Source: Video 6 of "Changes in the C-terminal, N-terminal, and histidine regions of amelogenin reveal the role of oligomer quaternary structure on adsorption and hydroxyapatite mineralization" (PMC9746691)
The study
Amelogenin is a protein needed to form tooth enamel. The authors removed chosen residues from recombinant amelogenin (rpM179), made in E. coli, and tested how each variant interacts with hydroxyapatite, the enamel mineral, and affects mineralization.

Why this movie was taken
It is one of a set filming each protein at the same low concentration. Here the protein is Delta, which lacks the 14 C-terminal residues A167 to D180, at 15.6 µg/ml (ppm) in 25 mM Tris-HCl, pH 8.0, at ambient temperature. No cells are present. A single panel shows in situ atomic force microscopy of the (100) face of a hydroxyapatite single crystal in liquid. There is no fluorescent marker; colour normally represents surface height in such images, brighter being higher, although no colour scale is given. The printed clock runs from 0 to 125.68 min; the paper defines zero as injection of protein into the liquid cell. The first frame already has irregular brighter patches and darker spots that the paper does not identify. Scale bar 200 nm.

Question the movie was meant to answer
Does this protein variant adsorb onto the crystal face, and if so how much, in what form, and how does coverage change with time?

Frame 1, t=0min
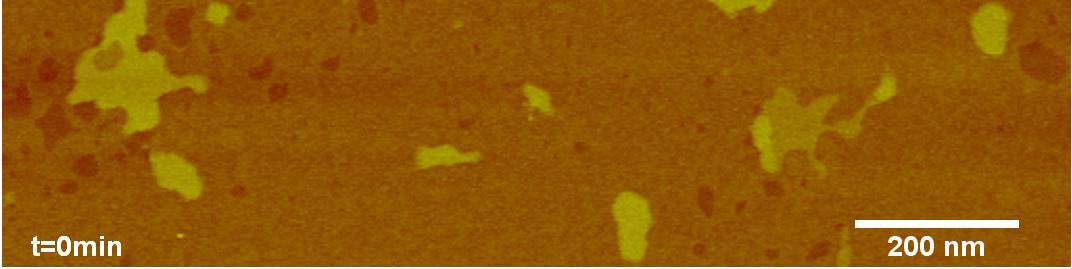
Amelogenin is the main protein of developing enamel matrix. Most of the molecule is hydrophobic and drives self-assembly into oligomers and nanospheres, while its short, charged C-terminus is thought from other work to help hold it against hydroxyapatite; enamel proteases normally clip this tail early. Delta lacks the last 14 residues, so this experiment asks whether the remaining protein can still bind the (100) crystal face, where calcium and phosphate ions offer charged sites, and whether it does so as small units, clusters or a film.

At injection, the crystal face is mostly bare and flat at this resolution. It carries a few raised islands, from tens of nanometres to more than 150 nm across, and shallow depressions mostly a few tens of nanometres wide. The islands have sharp, lobed edges and even tops at discrete levels: most share one height, while the branched island is full height on one side and only about half that on the other, and a small area enclosed by the largest island is also intermediate. Such shared levels suggest mineral, probably remnants of thin crystal layers beside dissolution pits. Protein that landed before the scan, or other surface deposits, cannot be excluded without heights. Only a few isolated specks are small enough to suggest single protein assemblies, so there is no clear Delta adsorption yet. This relief is the baseline: new binding should appear as added raised particles or patches on the open terrace.

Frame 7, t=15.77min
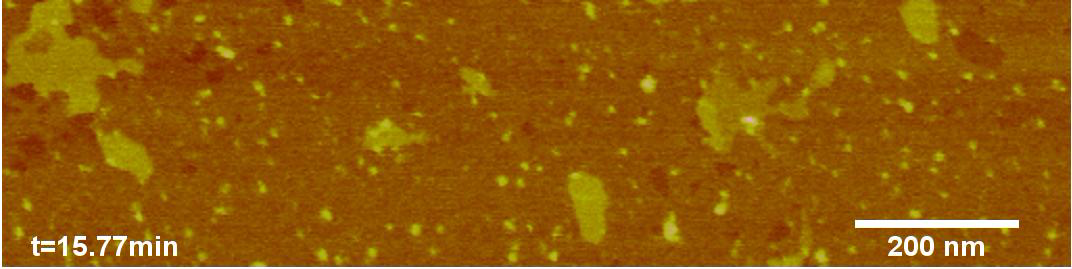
Delta is binding to the crystal face, so the C-terminal tail is not strictly required for adsorption. Faint specks dot the terrace by about 2 min, and discrete raised particles then accumulate steadily to 15.77 min, scattered over most of the open face with no spreading film. Most are about 10 nm wide, which the tip probably exaggerates, so they are more likely small oligomers than intact nanospheres. A few larger, taller ones, including one on an island by 2.18 min, are probably aggregates that landed whole.

Several particles keep their place between scans while others join them, suggesting that attachment outpaces release, though coverage remains sparse. Some sit on island edges, where exposed ions might bind more strongly, but the scattered pattern means steps are not the only sites. The large islands largely keep their outlines as particles accumulate, which supports the earlier view that they are mineral.

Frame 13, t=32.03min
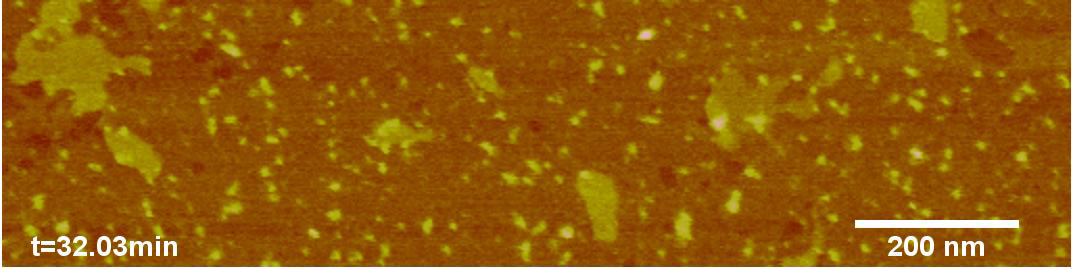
Delta keeps binding as separate particles, and coverage rises gradually without spreading into a film. Particles on the open terrace become denser and many look broader by 32.03 min, so oligomers are probably still arriving from solution, some beside protein already bound. Slow rearrangement of bound protein could also contribute. Below the branched island, which gained a tall particle at 2.18 min, two touching particles hold their place throughout while the gap between them becomes less distinct, consistent with local clustering, although tip broadening could blur them together.

Larger assemblies also arrive. A second tall particle, absent from the branched island at 18.35 min, is there at nearly full size at 21.17 min and stays. Another lands on bare terrace beside the branched island between 26.37 and 32.03 min, where nothing stood before. Both favour an aggregate landing whole over growth from a small nucleus, and the second shows that large units can attach without protein already beneath them. The older particle on the branched island looks lower by the end, perhaps through flattening or partial loss. Some faint specks vary between scans, so weak or reversible attachment is possible, but the net balance still favours binding. Island outlines and most depressions persist, showing little mineral change.

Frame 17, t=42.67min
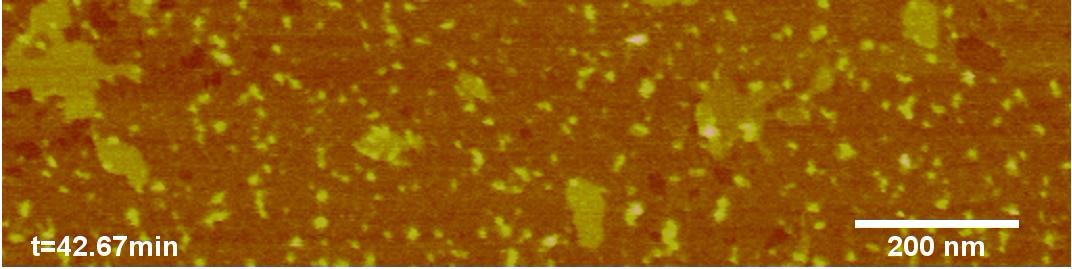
Delta is still accumulating, but much of the visible change now happens at or beside protein already on the face, so bound protein probably offers landing sites alongside bare mineral. Next to the elongated island, two small particles stay separate through 37.23 min. By 39.92 min a much taller assembly occupies the upper one's position and joins the lower, and the pair persists at 42.67 min. So abrupt a rise within one scan interval suggests that an oligomer or aggregate landed on bound protein, probably through hydrophobic contacts that remain without the C-terminal tail. Sideways merging alone would not easily add that height.

Nearby, a particle and its fainter neighbour become one elongated body by 37.23 min, through added protein or a small rearrangement. Elsewhere most particles keep their places relative to the islands, coverage rises only modestly, and wide bare terrace remains. Delta is therefore forming scattered clusters, with no continuous film, while the main island outlines largely persist.

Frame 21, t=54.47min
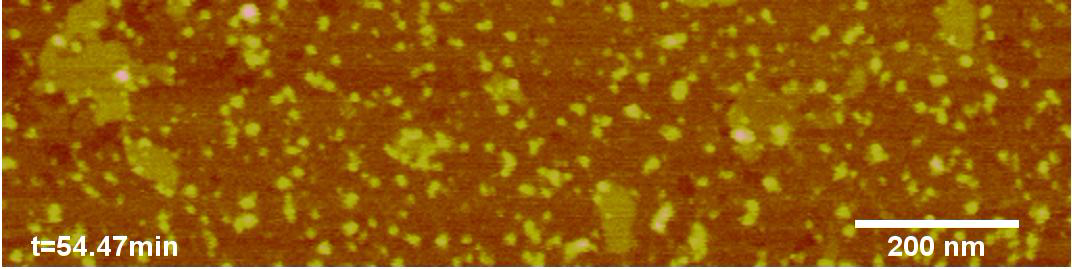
Delta continues to bind as separate particles, and the clearest gains are tall assemblies landing whole. On the largest island, the flat top is empty near its slender arm at 45.68 min, but a tall particle stands there at 48.37 min and stays through 54.47 min, keeping its place relative to the island edges. Another tall assembly appears on open terrace beyond that island by 45.68 min and also persists. A third lands on nearly bare terrace between the elongated and branched islands by 51.10 min and is still there, though lower, at 54.47 min. Beside the elongated island, the lower member of the joined pair becomes tall between 51.10 and 54.47 min, so bound protein also receives large units. Appearance within one scan again favours capture of preformed aggregates. Their persistence suggests many contacts with the surface, making release slow even without the C-terminal tail.

Small particles increase only modestly. By 54.47 min, particles across the whole face look rounder and broader at once, as would follow from a blunter tip, so this is weak evidence for growth of every cluster. Wide bare terrace still separates the clusters, and the islands keep their main outlines, showing no clear mineral growth or dissolution.

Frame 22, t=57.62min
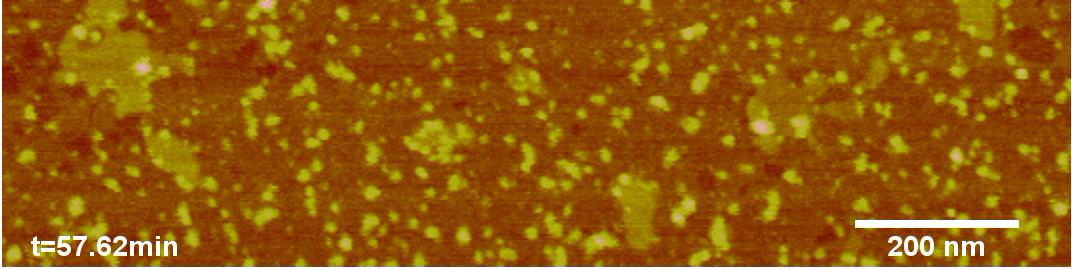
Delta's adsorbed layer barely changes over these 3 min. Nearly every particle keeps its place relative to its neighbours and the islands, and the shared sideways shift of protein and mineral is scanner drift, not protein moving over the crystal. The tall assemblies on the largest island and on the terrace beyond it both persist, so release remains slow.

One small particle between the elongated island and the crescent-shaped cluster becomes broader and taller, suggesting that it captured another small oligomer, though one scan cannot rule out a change in tip contact.

Beside the elongated island, the tall pair now shows two distinct peaks with a waist between them. The assemblies are therefore probably touching without having fused into one body, and their earlier smoother outline may owe something to the tip. Such limited coalescence would help keep Delta as discrete clusters with bare terrace between them. The mineral islands and pits persist.

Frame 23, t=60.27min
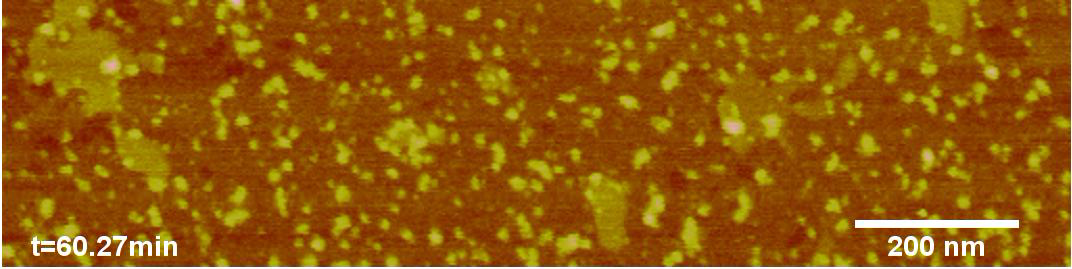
Delta's layer is close to steady over this 2.65 min interval. Once the shared drift of protein and mineral is allowed for, nearly every particle reappears at the same place relative to its neighbours and the islands. The tall assembly on the largest island and the smaller particle on its slender arm both remain, so bound protein is neither releasing nor diffusing across the face measurably at this timescale. Many weak contacts per assembly probably hold it there, even without the C-terminal tail.

One small particle beside the lobed neighbour of that island looks lower, while a particle on that neighbour's edge looks slightly broader. Partial loss and protein capture are possible, but both differences are within scan-to-scan variation. No new tall assembly stands out, so such landings appear intermittent. Open terrace still separates the clusters, and island outlines and pits are unchanged, showing no film formation or clear mineral growth or dissolution.

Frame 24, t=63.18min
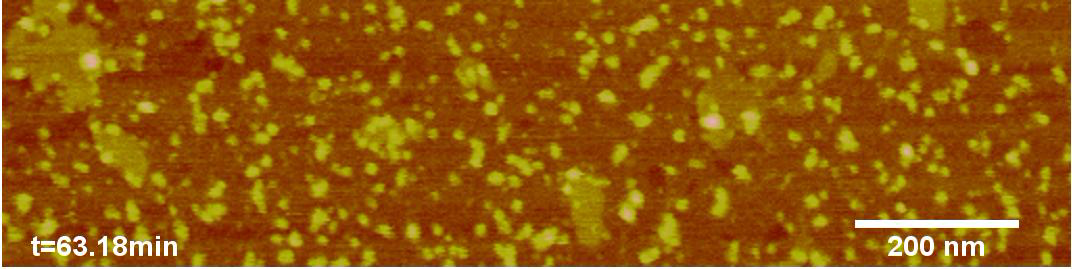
Delta captures another large assembly while the rest of its layer stays close to steady. On open terrace between the largest and lobed islands, where only a small particle among specks stood at 60.27 min, a clearly tall, broad particle is present at 63.18 min. A preformed aggregate probably landed whole, perhaps on or beside that small bound unit, although one scan cannot show whether it will stay.

Elsewhere nearly every particle keeps its place relative to the islands after the shared drift, so firm attachment still outweighs any visible release or surface diffusion. Near the elongated island, two touching particles that had a notch between them now form a smoother, fuller bean-shaped body, suggesting that a small oligomer filled the gap or that the pair settled into closer contact. By contrast, the tall pair beside the same island stays two-peaked and looks rounder, so contact does not quickly lead to fusion.

Particles across the face look slightly broader at once and several pits look more distinct, so changed tip contact may explain part of these shape differences. Bare terrace persists, with no film or clear mineral change.

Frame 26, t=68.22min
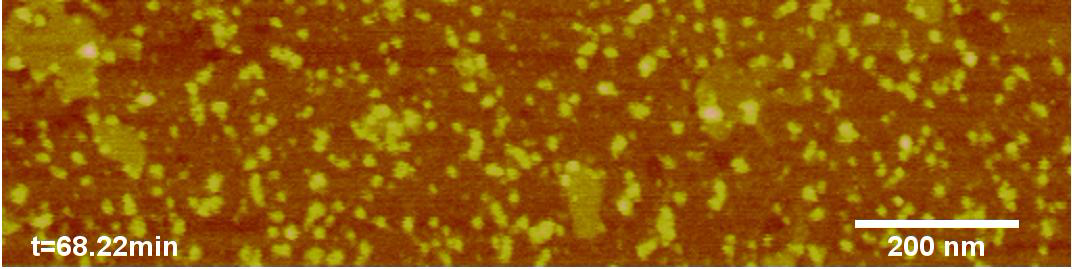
Delta's layer stays close to steady for another 5 min, and the clearest change is a loss of height within a bound cluster. In the two-peaked pair beside the elongated island, the upper assembly drops over successive scans from clearly tall to about the height of ordinary particles, while its partner falls less. The tall assemblies on the largest and neighbouring islands remain prominent, so a uniform contrast change is unlikely. Loosely stacked oligomers may have detached from the top or spread into closer contact with the crystal; disturbance by the tip is also possible. Protein held mainly by other protein may thus be less secure than protein touching mineral.

The bean-shaped body regains its waist and bend, so its fuller outline at 63.18 min was probably scan-to-scan variation, not gap filling or settling.

Most other particles keep their relative places. Bare terrace, pits and island outlines persist, with no film or clear mineral change.

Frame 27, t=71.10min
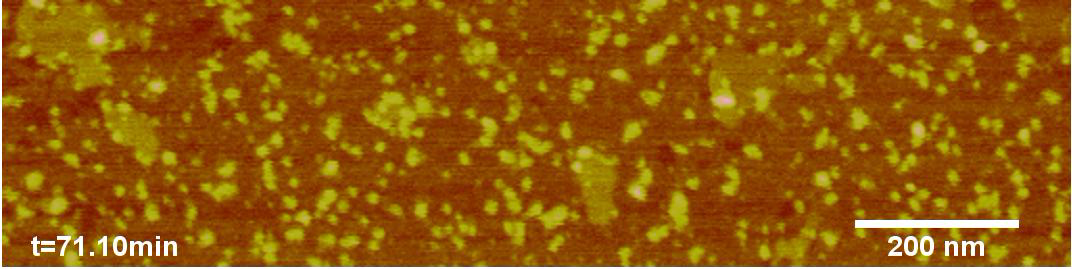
Delta's layer is again close to steady, with firm retention outweighing visible gain or loss. After the shared drift of protein and mineral is allowed for, nearly every particle reappears in place. Even two faint specks on open terrace near the elongated island keep their positions, so some of the smallest bound units, perhaps small oligomers, can hold for at least one scan interval. Not all faint specks are therefore transient.

In the pair beside that island, the upper assembly stays low and looks slimmer, while its partner is again clearly tall. The upper one's loss of height thus persists and is more likely real, through detachment or settling, whereas the partner's dip was probably scan variation.

The tall assemblies on the largest and neighbouring islands remain, though the latter looks stretched along the scan lines, probably a tip effect. No new tall landing stands out. Bare terrace, pits and island outlines persist, with no film or clear mineral change.

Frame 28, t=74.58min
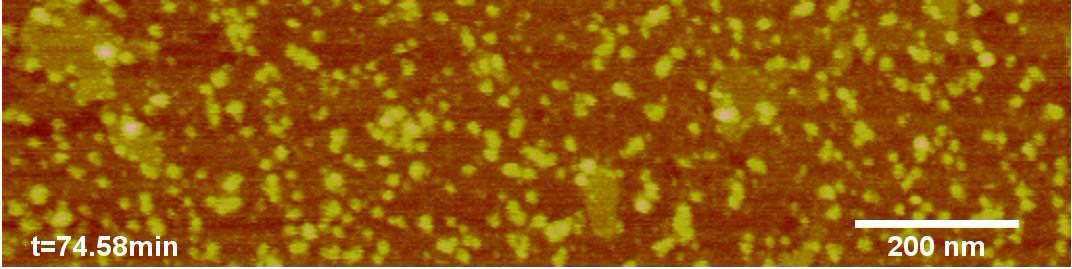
Delta is still capturing large assemblies from solution. On the lobed island next to the largest one, the end nearest that neighbour carried only small, low particles at 71.10 min and now carries a tall, rounded particle. The full height appears within one 3.5 min interval with no comparable precursor. This favours a preformed aggregate landing whole, perhaps on protein already bound at the island edge, over gradual growth, although one scan cannot show that it will stay. On the small island midway between the lobed and elongated islands, two particles in the crowded group also gain height, which may be further capture on bound protein.

Across the whole face, particles look about a tenth broader at once with little change in height. Tip contact probably explains most of this, so the apparent rise in coverage should not be read as a burst of binding.

Elsewhere the layer is held firmly: after the shared drift, nearly every particle keeps its place. In the pair beside the elongated island, the upper assembly stays low and its partner tall, supporting a lasting loss of height in the upper one. Bare terrace and the main island outlines persist, with no film or clear mineral change.

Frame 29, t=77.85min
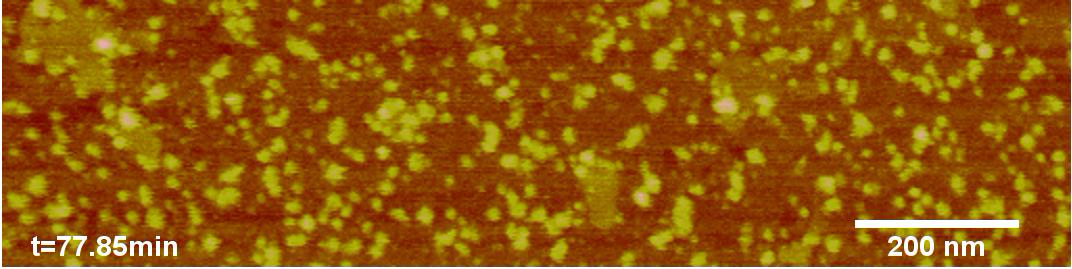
Delta firmly holds the assembly that landed last interval, and otherwise the layer changes little. The tall particle on the lobed island next to the largest one is still there in its place at that island's end, so the landing was lasting attachment over at least one more scan, not a passing contact. Its peak looks slightly lower and its outline more drawn out. The tall assemblies on the largest and branched islands and in the pair beside the elongated island do not lose height, so early settling against the surface, or shedding of loosely held oligomers, is more likely than a general contrast change. Edges are ragged along the scan lines, however, so disturbance by the tip remains possible.

On open terrace beyond the largest island, a faint speck becomes an ordinary-sized particle. It probably captured another small oligomer, suggesting that growth on an existing bound unit continues alongside whole-aggregate landings. A small particle just outside the island becomes fainter, possibly through partial loss, but one scan cannot decide.

Most other particles keep their relative places, and bare terrace and mineral islands persist.

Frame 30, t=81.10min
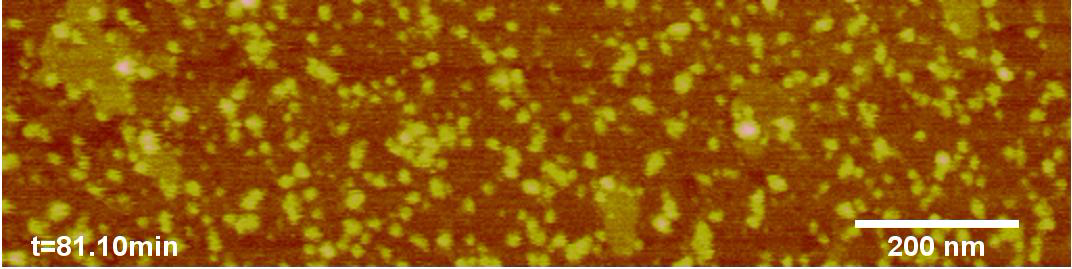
Delta's layer is close to steady again, and the clearest change is in the assembly that landed on the lobed island by 74.58 min. It keeps its place at the island's end but has lost more height, while the tall assemblies on the largest island and on the neighbour of the elongated island stay tall, the latter looking rounder and fuller. The assembly has more likely settled against the surface or shed loosely held oligomers, as the upper member of the tall pair may have done earlier, than changed with the contrast of the whole scan. That member remains low beside its tall partner.

The tall particle on the terrace between the largest and lobed islands looks slightly taller, possibly through capture of an oligomer, but one scan cannot decide.

Nearly all other particles keep their relative places. A tall particle and an island patch at the upper edge were carried into view by drift, so they are not new arrivals. Bare terrace and mineral islands persist, with no film.

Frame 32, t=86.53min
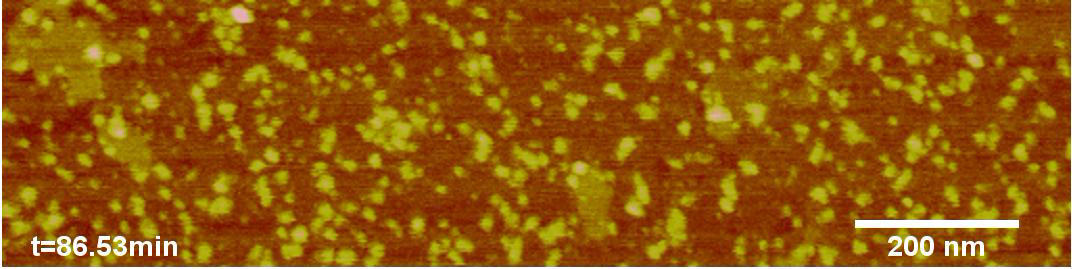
Delta is still capturing large assemblies from solution. Between 83.52 and 86.53 min, a very tall particle appears at the edge of the small cluster on open terrace just beyond the largest island, where only an ordinary particle or less stood before. Its position relative to that cluster, after drift, shows that it is not the tall particle seen at the upper edge at 81.10 min, which should now lie outside the scan. A preformed aggregate probably landed whole, perhaps helped by contacts with protein already bound there; one scan cannot show whether it will stay.

The assembly on the lobed island looks lower at 83.52 min but has a clear tall peak again at 86.53 min. This weakens my earlier reading of lasting settling or shedding: tip contact or a reversible rearrangement fits better, although fresh protein capture is possible.

Most other particles keep their relative places, and bare terrace and mineral islands persist, so coverage rises only slightly.

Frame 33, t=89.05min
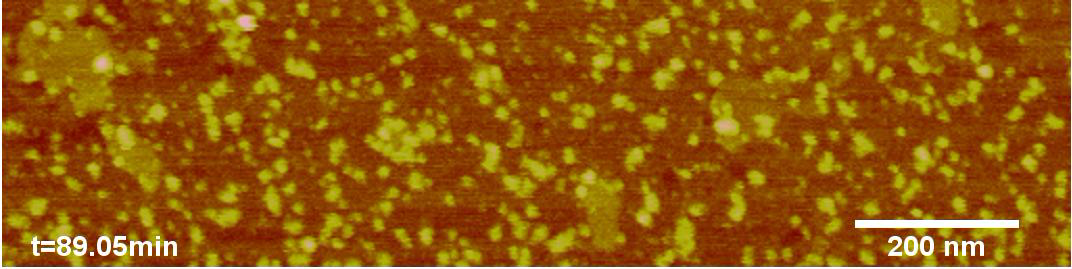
Delta still holds the very tall assembly that landed beside the largest island. After the shared drift, it reappears in place at the edge of its small cluster, still clearly tall but with a smaller footprint, so attachment has lasted at least one more scan, although part of the assembly may already be leaving or rearranging.

The assembly on the lobed island again loses its tall peak, while those on the largest island and on the elongated island's neighbour stay tall. These repeated swings without displacement suggest a loosely held or deformable top, perhaps disturbed by the tip, rather than steady settling.

In the pair beside the elongated island, the upper member now shows a narrow end pinched off from a fuller body, and one end of the bean-shaped body is also more distinct. Both may be oligomers touching without fusing, but scan-to-scan variation could explain both. Even the faint unit beside the bean stays put, consistent with some of the smallest units holding on.

Coverage barely changes, and bare terrace and mineral islands persist.

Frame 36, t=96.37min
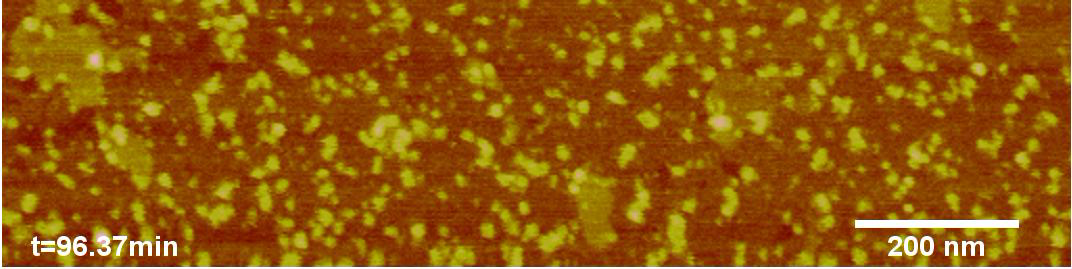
Delta loses one large assembly and gains another within the same few minutes. The very tall particle in the cluster beside the largest island narrows over successive scans, then drops between 93.97 and 96.37 min until it stands no higher than its neighbours. The tall assemblies on the largest island and on the elongated island's neighbour stay tall, so a general change in contrast is unlikely. Oligomers probably detached or settled, possibly helped by the tip, so some large captures add little lasting protein.

Over the same final scan, a tall assembly appears on open terrace beyond the lobed island, close to the clock label, where the part of that site left uncovered held only an ordinary particle at 93.97 min. This again favours an aggregate landing whole, here on or beside a small bound unit.

In the pair beside the elongated island, the notch between its members closes, reopens and closes again, so this reflects contact variation, not fusion. The assembly on the lobed island shows a narrow peak at 91.45 min and a broad, moderately raised top at 96.37 min. Most other particles, including a short row of faint units near a pit, keep their places; bare terrace and mineral islands persist.

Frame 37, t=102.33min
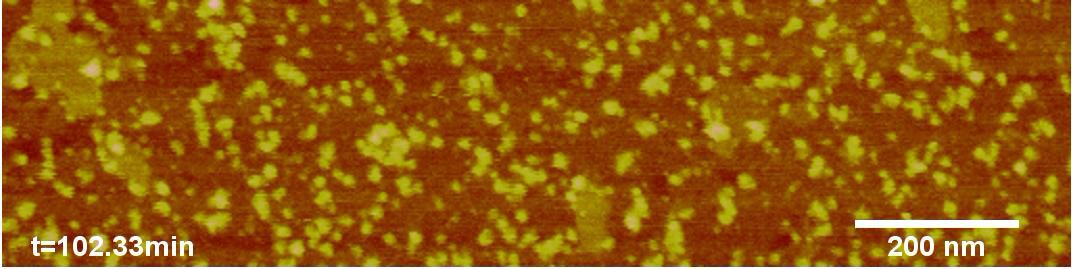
Delta's layer remains close to steady, and the visible changes are small adjustments within protein already bound. On the lobed island, the assembly had a broad, moderately raised top at 96.37 min. It now carries a narrower, taller peak at its end nearer the island's middle, where one also stood at 91.45 min, while its base stays put. A small oligomer may have landed on it, but these swings in height make a loosely held top, shifting by itself or under the tip, more plausible.

On the terrace beside this island, the particles of a column that had shown a notch at 96.37 min run together again, as they did at 91.45 and 93.97 min, and a nearby slender particle looks fuller. Captured oligomers could fill such gaps, but the repeated opening and closing, with edges ragged along the scan lines, points mainly to contact variation.

The tall assembly that landed beyond the lobed island is partly covered by the label, but its exposed part is still raised in place. Most other particles keep their relative places, leaving bare terrace and mineral islands, with no film.

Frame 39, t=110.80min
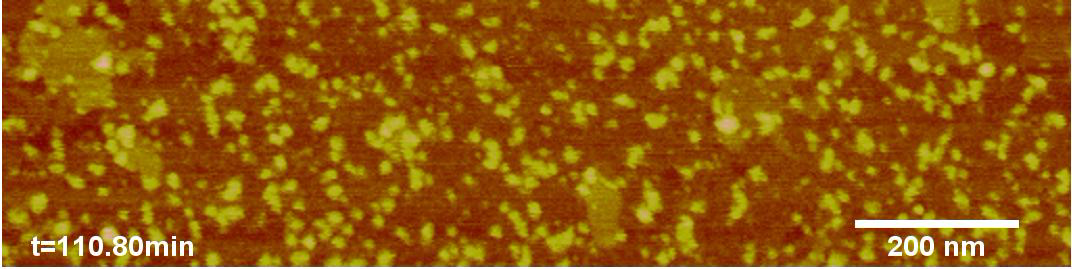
Delta's layer is close to steady, and protein already bound is still held. Drift has moved the tall assembly beyond the lobed island clear of the clock label. It stands at the place where it landed by 96.37 min and is still tall, so this large unit has stayed attached for at least 14 min on open terrace.

The lobed island's assembly keeps its narrow peak at 105.20 min, then loses it and broadens by 110.80 min, which favours a loosely held or deformable top over a fresh landing at 102.33 min. On one corner of the elongated island, the particle keeps its place but becomes slightly lower over the two scans, perhaps by settling. On open terrace beyond the lobed island, one ordinary particle gains height in the last scan. An oligomer may have been captured there, but one scan cannot decide.

Most other particles, including the faint row by the pit, keep their relative places. Bare terrace and mineral islands persist, with no film.

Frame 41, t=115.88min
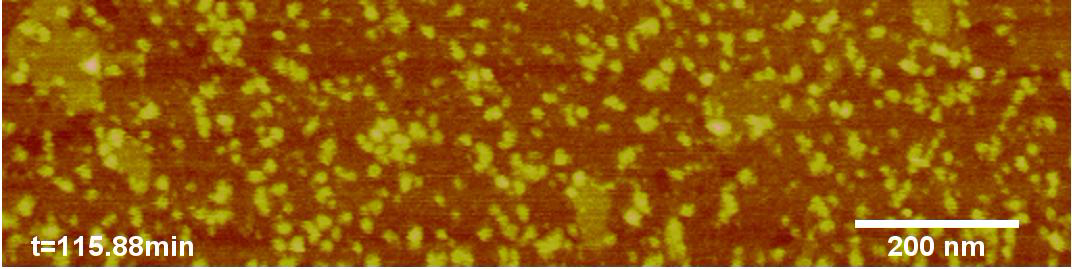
Delta's layer stays close to steady, and small gains appear and vanish within one or two scans. The open-terrace particle beyond the lobed island that rose at 110.80 min is back to ordinary height by 113.10 min. On the corner of the elongated island, the particle gains a clear tall peak at 113.10 min but has lost it by 115.88 min, while the tall assemblies on the largest island and the elongated island's neighbour stay tall. An oligomer may have been captured and released or settled, but contact variation or a deformable top would look the same.

In the pair beside that island, the lower member dips and recovers, which is scan variation. The upper member's narrow end fades over both scans, so a weakly held oligomer may be leaving. On open terrace between the pair and the neighbouring island, a separate speck now touches the larger particle beside it, consistent with slight rearrangement or added protein.

The faint row by the pit mostly persists. Bare terrace and mineral islands remain, so these small exchanges leave coverage nearly unchanged.

